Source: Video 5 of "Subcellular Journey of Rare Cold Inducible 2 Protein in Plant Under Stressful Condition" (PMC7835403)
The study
The authors review RCI2 proteins, small hydrophobic membrane proteins with two transmembrane domains, whose expression is induced by salt, cold and drought in many plants. Some members also carry a hydrophilic C-terminal tail. The review covers their expression, location in the cell and possible functions, and includes films of RCI2 proteins from the oil crop camelina (Camelina sativa).

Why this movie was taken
It is one of six films of different camelina RCI2 proteins (CsRCI2A, B, C, E, F and G), each transiently expressed in tobacco leaf cells. If the films follow that order, this one shows CsRCI2F, a tail-type member, but the file has no caption or label to confirm it. Green is taken to be the fluorescent protein (GFP or YFP; which one is not stated here) fused to the RCI2 protein. Single panel, 30 frames, 512 by 512 pixels. No stress treatment is mentioned for this film. Frame interval, scale and whether it is a single optical plane are not given.

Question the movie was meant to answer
Where in the leaf cells is the tagged RCI2 protein found, and does its distribution change over time?

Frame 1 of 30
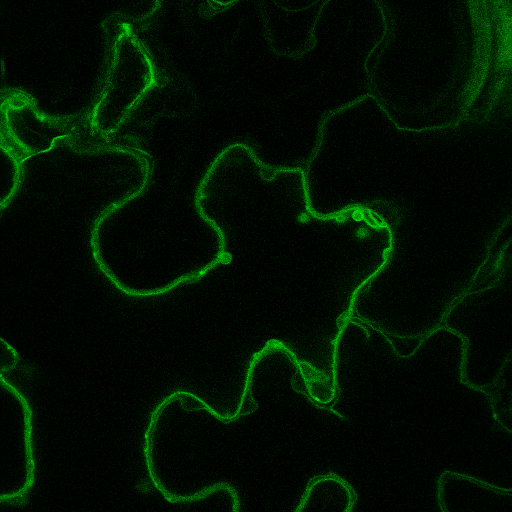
These are epidermal pavement cells of a tobacco leaf, interlocked by wavy walls and made transiently to express a fluorescently tagged camelina RCI2, perhaps CsRCI2F. In such cells a huge central vacuole normally presses the cytoplasm into a thin layer, so the plasma membrane and the vacuole's membrane, the tonoplast, run almost side by side. They separate where cytoplasm, a nucleus or plastids lie between them. With two transmembrane domains, RCI2 should stay in membranes, and the film asks which ones and whether the pattern changes.

At the start, the protein follows the lobed cell edges, leaving the vacuole interiors dark, which fits plasma membrane labelling. Yet thin membranes also leave the edge and loop inward around pockets, most clearly at the lower lobes of the central cell, so some protein probably lies on the tonoplast or another internal membrane. Small round bodies, several with bright rims, sit along the periphery; they could be vacuolar membrane bulbs, membrane folded around organelles, or compartments swollen by overexpression. Fine strands near the right-hand edge may be cytoplasmic strands or membrane folds. Without a membrane marker these identities stay open. Neighbouring cells differ in brightness, as expected from uneven transient expression and focus. One frame cannot show movement.

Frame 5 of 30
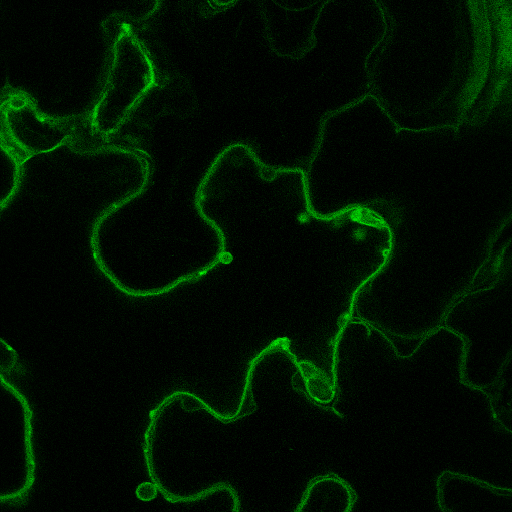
The labelled membranes inside these cells are moving while the lobed outlines stay put, which separates a stable pool, probably plasma membrane held against the wall, from a mobile internal one. Beside the lower-left lobe, a faint blur sharpens frame by frame into a round body with a labelled rim and dark lumen. Because the neighbouring edge stays in focus, the body most likely drifted into the optical plane, though swelling could contribute. The tagged RCI2 sits on its bounding membrane, which fits a tonoplast bulb or an enlarged vesicle better than a solid aggregate.

Elsewhere, a swelling on the crest of the central cell's lower edge shifts along it, the pocket beside it resolves into an oval outline, and a kinked strand at the far left straightens. Actin–myosin streaming and tension in cytoplasmic strands probably drive this. The overall distribution of the protein has not changed: its carrier membranes are rearranging.

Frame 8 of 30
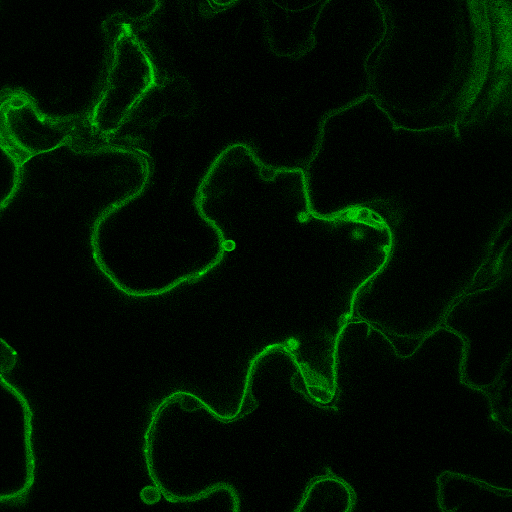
The tagged RCI2's small, rounded compartments are now travelling along the cell cortex, which supports a mobile internal pool beside a stationary plasma-membrane pool. On the central cell's inner lobe, a rim-labelled body slides along the edge in uneven steps, barely moving at first and then jumping almost its own diameter, while the wavy outline beneath it stays put. Stop-and-go travel fits myosin-driven movement on actin, or dragging by streaming cytoplasm, better than free diffusion. The body bulges toward the vacuole, so it could be a tonoplast bulb or an organelle in the cortical layer.

In the lower neighbouring cell, a short labelled spike that projected from the membrane beneath the pocket into the vacuole shortens almost to its base. It is probably the visible end of a cytoplasmic strand, withdrawing or tilting out of the plane.

On the lower crest, the swelling moves on and rounds into a distinct bead, which need not mean it has pinched off. In the central cell's pocket beside it, the dark compartment narrows as diffuse signal extends over it, probably a membrane turning face-on. The lower-left body's lumen looks hazier, consistent with a changed optical section.

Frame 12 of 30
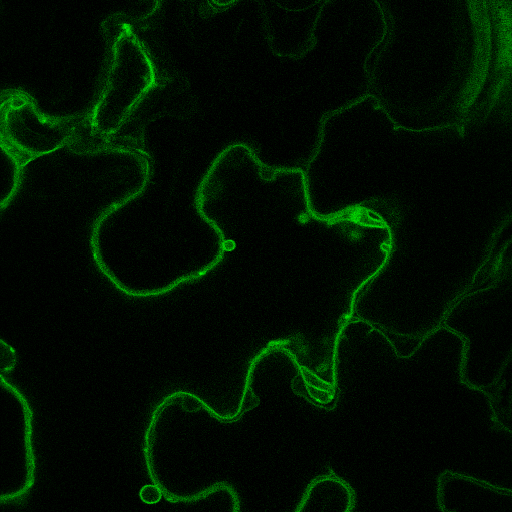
The internal RCI2-labelled membranes keep shifting in depth as well as along the cortex, while the plasma-membrane-like outlines hold still. In the pocket beside the lower crest, the diffuse signal contracts into two sharp lines spanning the pocket, supporting the earlier reading of a membrane sheet seen obliquely and now closer to edge-on. The lower-left body's lumen clears to leave a crisp rim, as expected when the section moves from its cap toward its middle. This supports the protein lying on its bounding membrane.

The bead on the crest blurs progressively and fades into haze while its neighbours stay sharp, so it probably moved out of the optical plane; nothing shows that it burst or fused. On the central cell's right edge, a small body that had shown a ring earlier smears and then reopens around a dark lumen, so drift or rotation through the plane explains it better than a new compartment forming. Along the edge beside the right shoulder, the labelled layer thickens toward the vacuole, probably as cytoplasm gathers there. The inner-lobe body, mobile earlier, now stays almost stationary, perhaps tethered, consistent with stop-and-go transport.

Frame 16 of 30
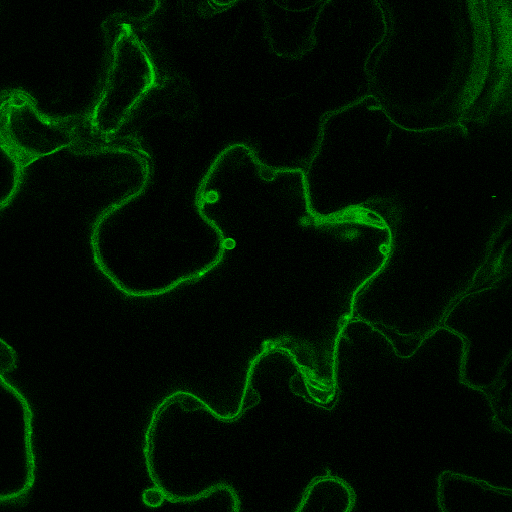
A layer of RCI2-labelled membrane and cytoplasm spreads along the central cell's upper right edge, from the right shoulder toward the upper corner. Its blunt leading end advances over a few frames while the wall beneath it stays put, so streaming cytoplasm, bounded by tonoplast on its vacuolar side, probably carries it along the cortex; a membrane fold sliding through the plane could look similar.

Another rimmed body now enters view. On the inner lobe, above the body already there, a faint haze condenses into a blurred spot and then a small ring, shifting slightly as it sharpens. The gradual focusing beside an unchanged outline suggests arrival from another depth rather than budding on the spot. The older body barely moves, so neighbouring compartments on one stretch of cortex behave independently, as expected if each is tethered or pulled locally along actin.

In the lower pocket, the two spanning membranes buckle into several close folds with diffuse signal between them, probably a slack, flexible sheet pushed by streaming; this suits tonoplast better than wall-pressed plasma membrane. The crest swelling slides toward the lower-left lobe, and the right-edge body rounds up and shifts inward. The protein's overall distribution remains the same.

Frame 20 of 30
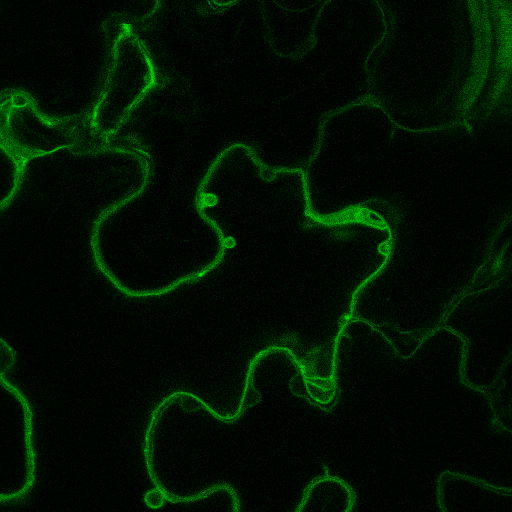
The labelled layer spreading along the central cell's upper right edge now reaches the upper corner and stays thickened, which suggests that cytoplasm has accumulated along this stretch. The blurred body at the corner dims as the layer arrives, and another beneath the shoulder smears and fades. Both may have sunk out of the plane or been displaced; their incorporation into the layer is not shown.

The slack internal membrane in the lower pocket is pulling out again: the crowded folds separate into a few smoother membranes, the uppermost now running almost straight across the pocket's mouth, while diffuse signal spreads above it, probably membrane sloping out of the plane. Buckling followed by straightening on an unchanged cell edge suggests a flexible sheet, plausibly tonoplast, under shifting tension from streaming cytoplasm.

On the neighbouring crest, the swelling shrinks and blurs, leaving a smooth outline beneath faint haze. It probably changed depth like the earlier bead, although flattening cannot be excluded. The right-edge body widens into a clearer rimmed compartment, and the upper inner-lobe body creeps in against the edge as its lower neighbour stays put.

RCI2 thus remains on the stable periphery and on mobile internal membranes, with no clear redistribution between them.

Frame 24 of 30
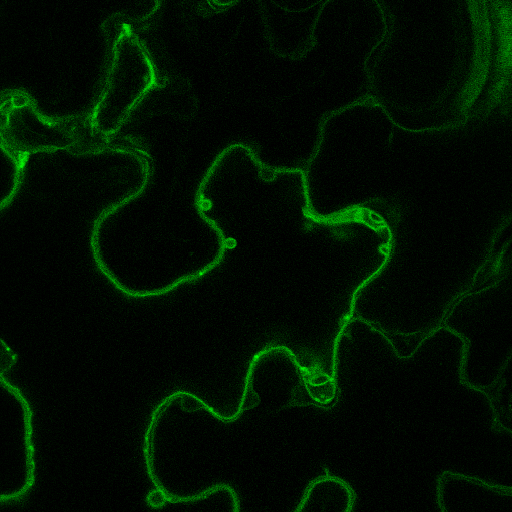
The cytoplasm of the lower neighbouring cell briefly bridges its vacuole. The two small membrane flaps on either side of that cell's lobe, beneath the crest, become joined by a thin labelled strand that shows along its whole length at once, persists for two frames, then fades in the middle to leave a stub beside the pocket. This looks like a transvacuolar strand, a tonoplast-bounded thread of cytoplasm, carried through the optical plane; outgrowth and breakage would be less likely to make the whole span appear together. It strengthens the case for RCI2 on the tonoplast, although ER inside the strand could contribute.

In the adjoining pocket, the straight upper membrane bows until two folds enclose a small oval, more sign of a slack sheet. The upper inner-lobe body sharpens into a smaller ring, still separate from its stationary neighbour. At the upper corner, a small ring appears on the edge and blurs again while the older haze persists beside it, so this is probably a different body. At the right shoulder, the membrane bounding the lens-shaped compartment kinks outward into the vacuole and haze spreads below it, as if its cytoplasm were swelling or being pushed along the cortex. The plasma-membrane-like outline stays put.

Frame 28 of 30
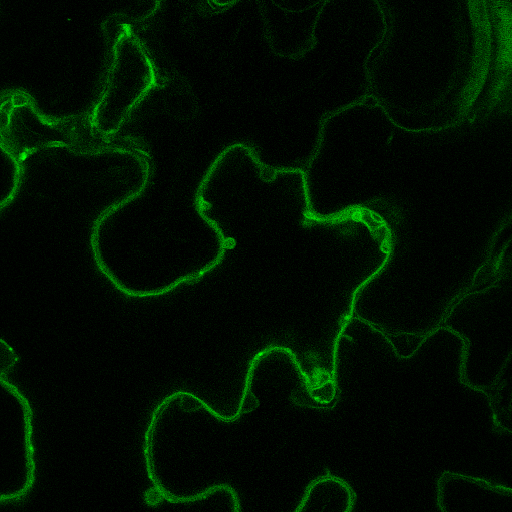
A sheet of RCI2-labelled membrane extends along the cortex from the central cell's right shoulder. The compartment's kinked inner boundary reaches farther into the vacuole, and haze below it spreads down the edge until it meets the right-edge body, which flattens back against the cortex. Cytoplasm moving along the edge beneath the tonoplast would push the membrane out this way, though a sheet entering the plane could contribute. A compact bright body that had been hazy within the shoulder becomes distinct again.

In the lower pocket, the small oval between two folds flattens, leaving one slanting membrane. Above it, the diffuse signal gathers into a rounded, brighter patch, probably the slack sheet heaping up and seen partly face-on. The pocket's total signal hardly changes, so folded membrane is more likely than new protein.

On the inner lobe, the upper body loses its ring within about two frames and becomes a low, blurred bump. Its lower neighbour remains a rimmed body, so the upper one probably sank out of the plane or flattened against the edge; fusion is not shown. In the lower neighbour, the transvacuolar strand's stub disappears and the flap beside it loses its crisp rim, which fits both leaving the plane.

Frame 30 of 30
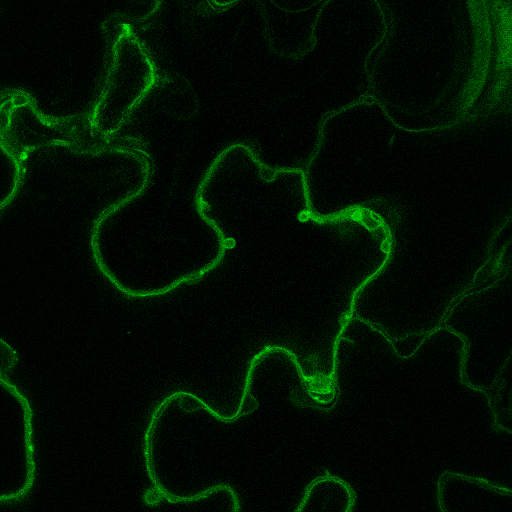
The internal membranes carrying RCI2 are still moving as the film ends. At the central cell's upper corner, a haze condenses over two frames into a crisp ring with a dark lumen, projecting toward the vacuole. The adjoining edge stays sharp, so a rimmed body probably drifted into the plane, perhaps the one that faded there earlier. A small bead also creeps up the lower crest while a second appears behind it, fitting transport along cortical actin.

In the lower pocket, the rounded patch spreads into a broad band across the mouth, and the dark space beneath narrows to a crescent. The slack sheet is probably being pressed deeper and seen partly face-on.

Over the whole film, RCI2 remains on a fixed, plasma-membrane-like periphery and on mobile internal membranes, plausibly including tonoplast. These membranes rearrange without clear net redistribution of the protein. Confirming their identity would need tonoplast and ER markers, and overexpression could contribute to the internal pool.

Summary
In these tobacco epidermal cells, the tagged RCI2 protein marks two kinds of membrane that behave differently. One pool follows the lobed cell outlines and stays fixed from frame 1 to 30, as expected of plasma membrane pressed against the wall. The other lies on internal membranes that move between wall and vacuole, probably driven by actin–myosin streaming.

A rimmed body on the central cell's inner lobe jumped about its own diameter along the edge between frames 6 and 9, then stayed almost still. A second came into focus above it by frame 16, crept in against the edge, and flattened or sank out of the plane by frame 28. Along the upper right edge, a labelled layer spread from the shoulder to the upper corner (frames 9–20), stayed thick, then thinned after frame 26. A sheet also extended from the shoulder down to the right-edge body (frames 23–29). In the lower pocket, a slack membrane showed as two lines at frame 12, buckled by frame 16, straightened by frame 20, enclosed an oval at frame 24 and spread into a band by frame 30. In the lower neighbour, a membrane spike withdrew by frame 9, and a thin strand, probably transvacuolar, crossed the plane at frames 22–23. Changes in focal depth account for part of this.

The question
The movie answers partly. RCI2 is membrane-associated: labelled edges and rims surround dark vacuole interiors and dark lumens (frames 1, 8, 16). The fixed outlines fit plasma membrane, where most Arabidopsis RCI2 proteins tested were found in onion cells; one went to internal membranes [PMC6288971]. Here the rimmed bodies, the folding sheet (frames 12–30) and the brief strand (frames 22–23) show an additional internal pool, plausibly tonoplast, although ER or other compartments remain possible without markers. The carrier membranes clearly move, yet I saw no clear net transfer of protein between the pools: total signal fell only about 3% over the film, and local brightening came with folding. Slow exchange is not excluded. Without stress or an untagged control, the film cannot show regulated relocation. Nor can it exclude tag effects: tonoplast bulbs occur naturally, but dimerising GFP tags have been proposed to promote them [PMC4411111]. The protein's identity as CsRCI2F is also unconfirmed.

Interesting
First, neighbouring rimmed bodies differ in mobility: the lower inner-lobe body parks after frame 9 while the upper one creeps (frames 16–24), and the lower-left body stays beside its lobe. This could mean local tethering, to actin or ER contact sites. I am confident of the difference, much less of the cause. Actin and ER markers with latrunculin B would test it.

Second, the lower pocket's membrane repeatedly buckles and straightens on a fixed edge, suggesting surplus, low-tension tonoplast. Moderate confidence. A tonoplast marker, fast z-stacks and mild osmotic changes would test it, with weaker expression and a non-dimerising tag checking whether the construct makes the folds.

Third, the central cell's right shoulder holds a membrane-bounded, lens-shaped compartment throughout, and labelled layers spread from it in both directions: toward the upper corner first (frames 9–20), then down the right edge (frames 23–29). Cytoplasm may collect there, perhaps around an organelle such as a plastid or nucleus, and feed streaming along the cortex. The spreading is clear in the plane; the source and the compartment's identity are guesses. Chlorophyll autofluorescence, a DNA stain, a cytosolic marker and z-stacks would distinguish these.

